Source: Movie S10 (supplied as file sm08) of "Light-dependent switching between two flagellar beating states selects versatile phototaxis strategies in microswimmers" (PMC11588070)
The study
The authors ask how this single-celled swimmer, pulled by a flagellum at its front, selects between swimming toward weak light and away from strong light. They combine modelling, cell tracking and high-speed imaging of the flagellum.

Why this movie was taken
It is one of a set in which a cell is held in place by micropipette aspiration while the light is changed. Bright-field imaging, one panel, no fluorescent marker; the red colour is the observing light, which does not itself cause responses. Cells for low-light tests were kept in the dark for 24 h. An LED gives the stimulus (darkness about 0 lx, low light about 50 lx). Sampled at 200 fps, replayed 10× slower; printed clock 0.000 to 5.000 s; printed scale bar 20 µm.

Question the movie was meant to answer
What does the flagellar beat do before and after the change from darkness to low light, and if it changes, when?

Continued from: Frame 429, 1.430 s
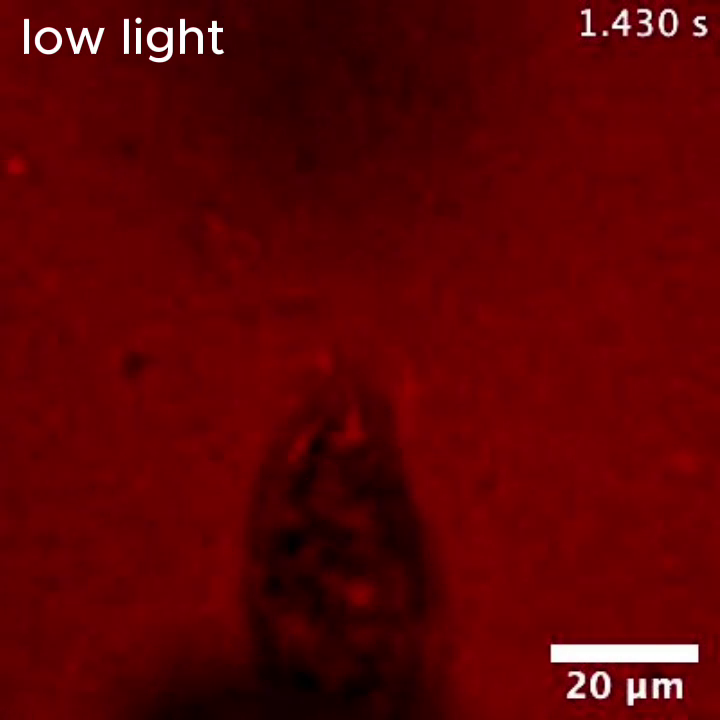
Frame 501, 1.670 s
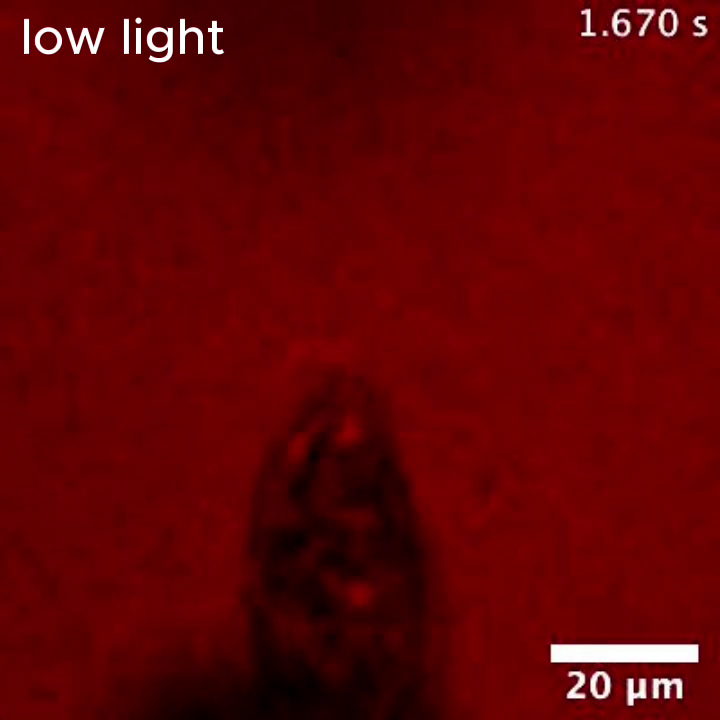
The cell is still beating its flagellum in the same two-sided form about half a second into low light. Traces at 1.440, 1.470-1.490, 1.520 and 1.550-1.560 s all arch to one side, cross in front of the anterior tip and curl into a loop by the opposite flank. They again come roughly 40 ms apart, about one beat. The span swings between 22 and 30 µm, even within 10 ms from 1.470 to 1.480 s, and the outer loop flattens from about 8 to 4 µm between 1.470 and 1.550 s, as moving bends would do. Neither traced end clearly meets the flagellar pocket, so calling one side "basal" was too confident. The flagellum is not traced after 1.560 s, so its shape then is not directly shown.

Two particles off one side of the cell drift rearward at roughly 45-50 µm/s between 1.430 and 1.590 s, the low end of earlier values. Pumping probably continues, but the blurred shadow ahead is fading, so less added flow could explain the slower drift. The granules hold their pattern, showing no clear roll.

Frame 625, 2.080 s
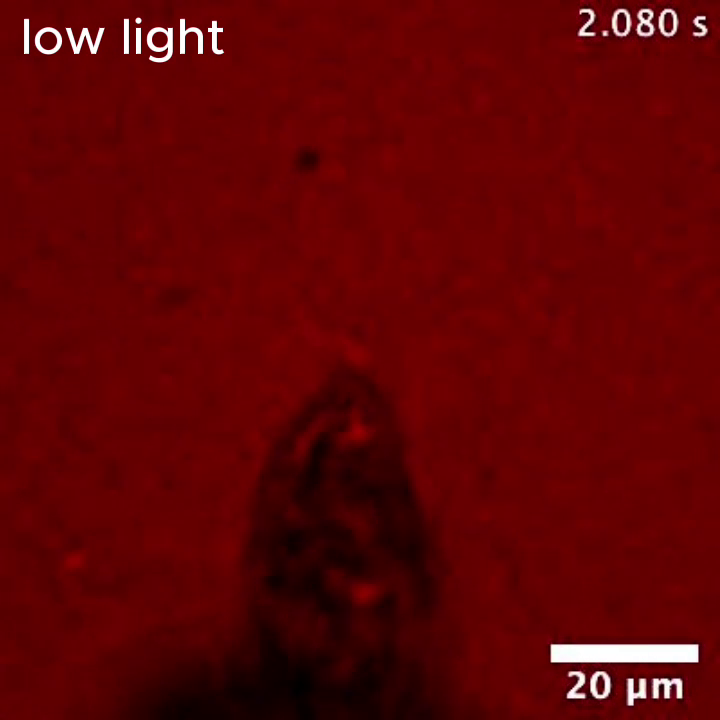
The cell is still beating its flagellum about a second into low light, although no trace is drawn. Since tracing stopped, the space just ahead of its anterior tip and beside its front has flickered about 25-27 times a second, a rhythm missing from water farther away, as a flagellum sweeping through focus would cause. The flicker is now strong within 12 µm of the tip and weaker beyond, where it was about as strong in the dark, which suits a beat held low, but particles also disturb this measure and the shape itself is not drawn.

A dark particle ahead of the cell comes about 11 µm closer between 1.870 and 2.080 s, at roughly 50-60 µm/s, as expected if the flagellum draws in water. The blurred shadow has gone by the later samples, so a passing swimmer is a weaker explanation for this pumping. Off one flank, a particle drifts rearward and outward at roughly 40-45 µm/s, while another farther forward on that side appears to move inward between 2.010 and 2.080 s. Uniform background flow would not produce opposite motions; a circulating current beside the beating flagellum could, though the second track has only two points. The speeds overlap those in darkness, so they show no clear light-induced change in pumping.

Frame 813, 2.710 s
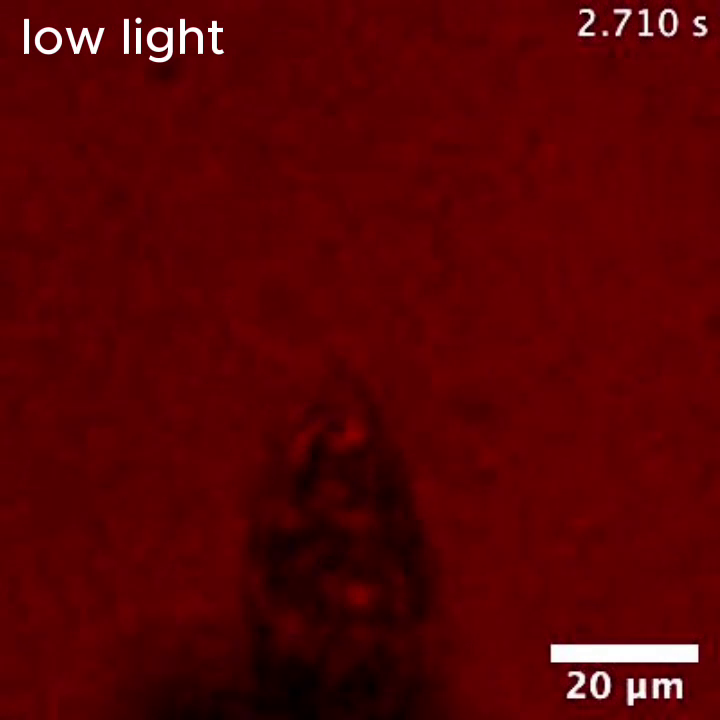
The held cell is probably still beating its flagellum 1.7 s into low light, with no sign of a clear switch, though no trace is drawn and the waveform cannot be judged. A faint thin line lies ahead of the anterior tip, slanting off to one flank, at 2.390 s and again at 2.710 s, about 10 µm long each time. It is probably a stretch of flagellum held briefly in focus on the side where earlier traces also passed, but two glimpses cannot show how it moves between them.

The particle off that flank keeps moving rearward from 2.080 to 2.290 s at roughly 50 µm/s, its outward drift slowing, which fits continued pumping at the pace seen before. The particle ahead of the cell is gone by 2.180 s, so the inflow there can no longer be followed. Granules and body outline hold their pattern, so the cell neither rolls nor changes shape, and any slower cAMP-driven change in the beat remains undetected rather than excluded.

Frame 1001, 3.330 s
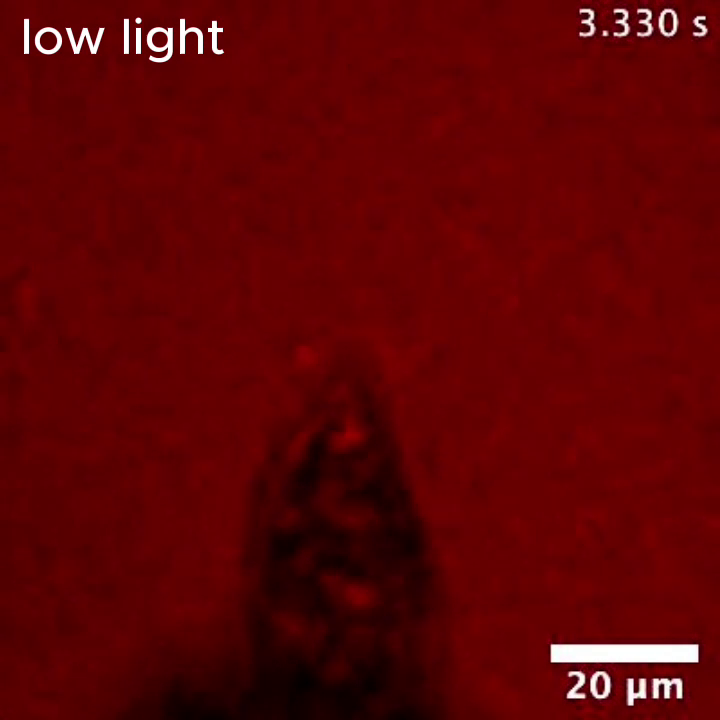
The cell probably continues to beat its flagellum 2.3 s into low light, because water is still drawn to its front and along its flank. A dark particle ahead of the cell comes about 7 µm closer between 2.710 and 2.810 s, roughly 70 µm/s, before it is lost from view. Off one flank, another particle moves rearward and inward from 2.810 to 3.020 s at about 40 µm/s. Particles on this flank drifted outward before, so a steady, uniform background flow explains these paths less well than currents set up by a beat whose plane or loop shifts. Slower speed near the body also fits, since its surface drags on the water.

A bright spot appears beside the anterior tip at 3.020 and 3.330 s, as a flagellar stretch or a passing particle would. With no trace drawn, the waveform remains unknown. The granules hold their pattern, so no roll is seen, and pumping gives no sign of a clear light-induced switch.

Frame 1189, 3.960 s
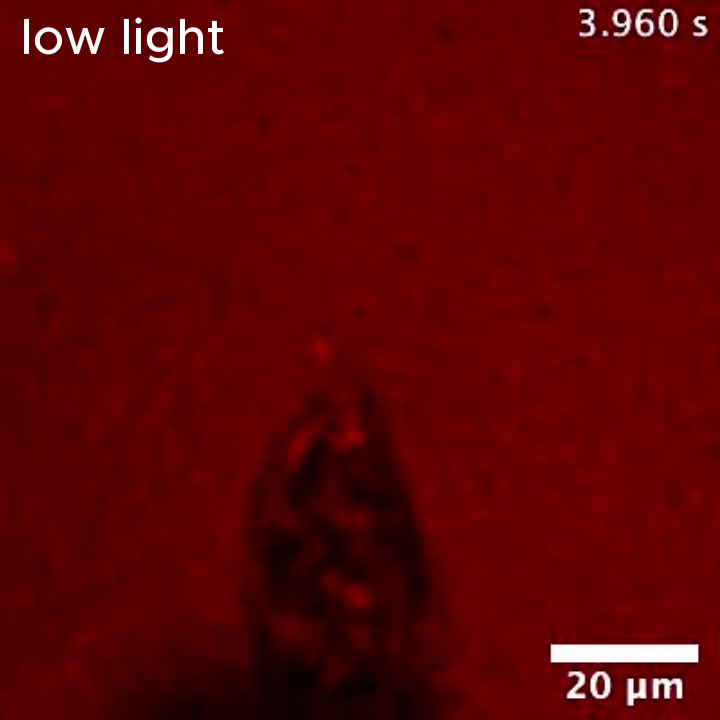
The cell is still beating its flagellum almost 3 s into low light, low beside its anterior tip. A small bright spot there is distinct at 3.330 and 3.440 s, missing from 3.540 to 3.750 s in samples about 100 ms apart, and back at 3.960 s within about 2-3 µm of its earlier place. Taken frame by frame, the tip and the space just ahead of it pulse about 27 times a second, a rhythm the distant water lacks. A free particle would be carried off and debris in an eddy would not keep such time, so the spot is a stretch of flagellum crossing focus once per beat; the gap comes from sampling that skips whole beats, not from a pause.

The rhythm is close to that in darkness, about 25-26 per second over a shorter stretch, too small a difference to claim a change in frequency. No particle can be followed reliably here, so pumping speed cannot be compared with darkness. The internal granules stay in place, showing no clear roll, and without a traced flagellum a subtle late change in waveform cannot be identified or excluded.

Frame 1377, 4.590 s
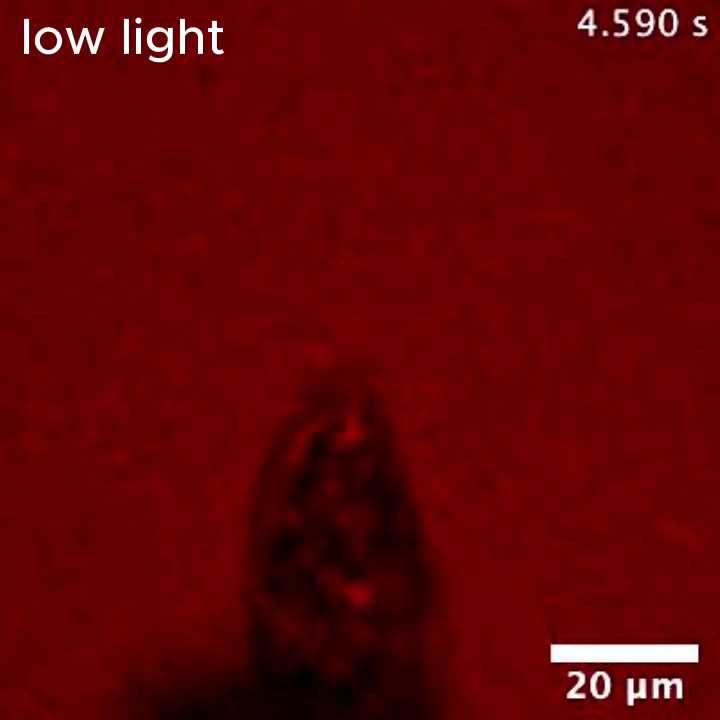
The cell is probably still beating its flagellum 3.6 s into low light, with no sign of a switch. A thin, arched process about 10 µm long lies just ahead of the anterior tip at 4.590 s, with a fainter arc there at 4.480 s, close to where the spot flashed at 3.960 s. This supports reading that spot as flagellum crossing focus, though the arc cannot be followed to its base or through a stroke.

Water still moves rearward. One bright particle well ahead of the cell and to one side comes about 17 µm closer between 4.170 and 4.380 s, roughly 80 µm/s. Off the opposite flank, another appears to move rearward and outward at about 110 µm/s from 4.480 to 4.590 s. Both speeds lie within the earlier range. However, the first particle starts about 60 µm from the tip, where flow driven by the flagellum should be weak, so background flow may carry part of it. The granules show no roll.

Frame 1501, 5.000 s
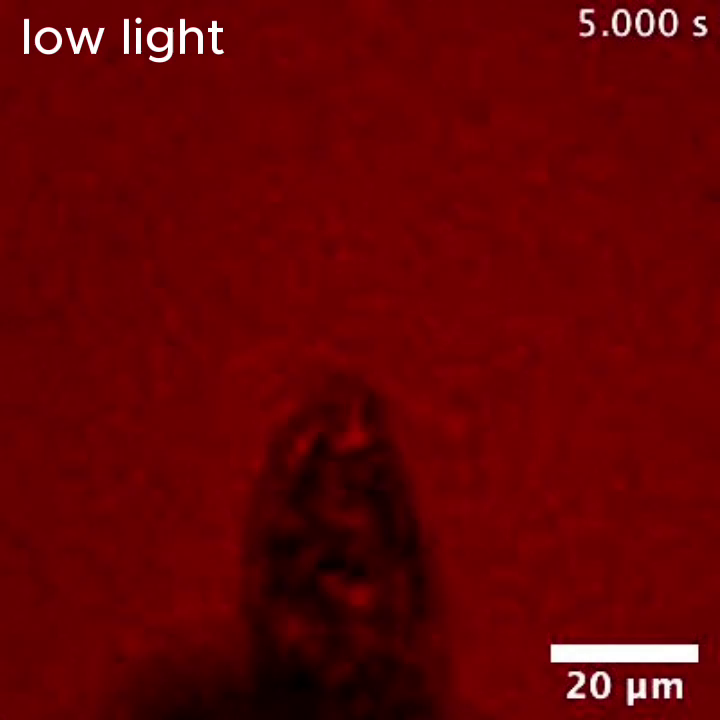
The held cell is still beating its flagellum 4 s into low light, drawing water back past its body. The tip and the water just around it keep flickering about 27-28 times a second to the end, as a regular flagellar beat would make them. One particle off a flank can be followed from 4.720 to 4.930 s: it moves rearward and gradually outward at about 65 µm/s, slowing only slightly, as pumped water would, though one track cannot rule out background flow. A bright spot beside the anterior tip at 4.660 s gives way to a faint oblique streak at 4.720 s, probably flagellum passing through focus.

The granules keep their places along the body, those farther back as well as those in front, so the cell has neither rolled nor visibly rearranged its contents.

The flagellum changed form once, from a forward loop to a low, two-sided beat between 0.780 and 0.890 s, before the label changed at 1.000 s, and kept the new form in every trace to 1.560 s. Later frames show that beating continued, but a slow or subtle cAMP-driven change in waveform remains possible.

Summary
*Euglena* pulls itself with one front flagellum, whose dynein motors bend the axoneme into a looping beat. In other work, photoactivated adenylyl cyclases near the flagellar base make cAMP in light and are needed for phototaxis (PMC13024336), and the flagellum's extension from the body changes with light signals (PMC8075587). Holding the cell keeps its sensor in a nearly fixed orientation, so the lamp sets the light it receives.

In darkness, the space ahead of the tip flickered about 25 times a second, showing the flagellum beating. Traces from 0.690 to 0.780 s show a loop thrown about 20-27 µm straight ahead. By 0.850 s the loop had tilted, and by 0.890-0.920 s it lay sideways across the tip with a curled end beside the opposite flank. The label changed to low light at 1.000 s. The flagellum kept this low, two-sided form in every trace to 1.560 s, its outer end alternating between open hook and closed loop. Beating then continued to 5.000 s at about 25-28 per second, while particles mostly moved rearward, roughly 40-110 µm/s. The body neither clearly rolled nor changed shape.

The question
The flagellum switches once, from a forward loop to a low, two-sided beat, between 0.780 and 0.890 s, and holds the new form for at least 0.67 s. Traces come roughly one beat apart, so this is probably a real change of form and not another phase of one cycle. The direction fits a light-selected beat: in companion recordings, cells in medium or low light use the two-sided form, a cell moved from strong to medium light adopts it about 0.3 s after the label, and a cell moved from low light to darkness goes the other way.

The timing does not fit simply. Here the switch comes 0.1-0.2 s before the light label. The lamp leaves no mark in these frames; in the two companions where it shows, it begins to change about 0.1 s before the label, which narrows the gap but leaves little or no time for a response. This movie alone therefore cannot say that low light caused the switch. It could be spontaneous, or the label and lamp may be offset. After the label no further switch is seen, and the beat frequency, about 25-26 per second before and 27 late on, does not clearly change. After 1.560 s the waveform is not traced, and one cell shows only its own response.

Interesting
1. The flagellum changed form before the printed light step, as a shadow, probably another swimmer, passed nearby. Spontaneous switching, an early lamp or disturbed flow could explain it. The change is fairly sure; its cause is not. Record the lamp on the same clock, film many cells in constant darkness to count spontaneous switches, and apply controlled flow pulses.

2. The flagellum changed where it beats while its frequency stayed near 25-27 per second. Steering may therefore act through the shape and direction of the beat more than its rate. Confidence is moderate, since the dark stretch is short and the waveform is traced for under a second. Measuring shape and frequency through every frame before and after the step would test this.

3. The cell kept its shape for 5 s, without squirming euglenoid movement. In other work, *Euglena* held on a capillary squirms only occasionally (PMC8075587), so holding alone probably does not trigger pellicle sliding, and the beat seen here may be little disturbed. The lack of squirming is fairly sure for the part in view; the explanation is a guess. Vary suction and light in many cells while tracking pellicle strips.

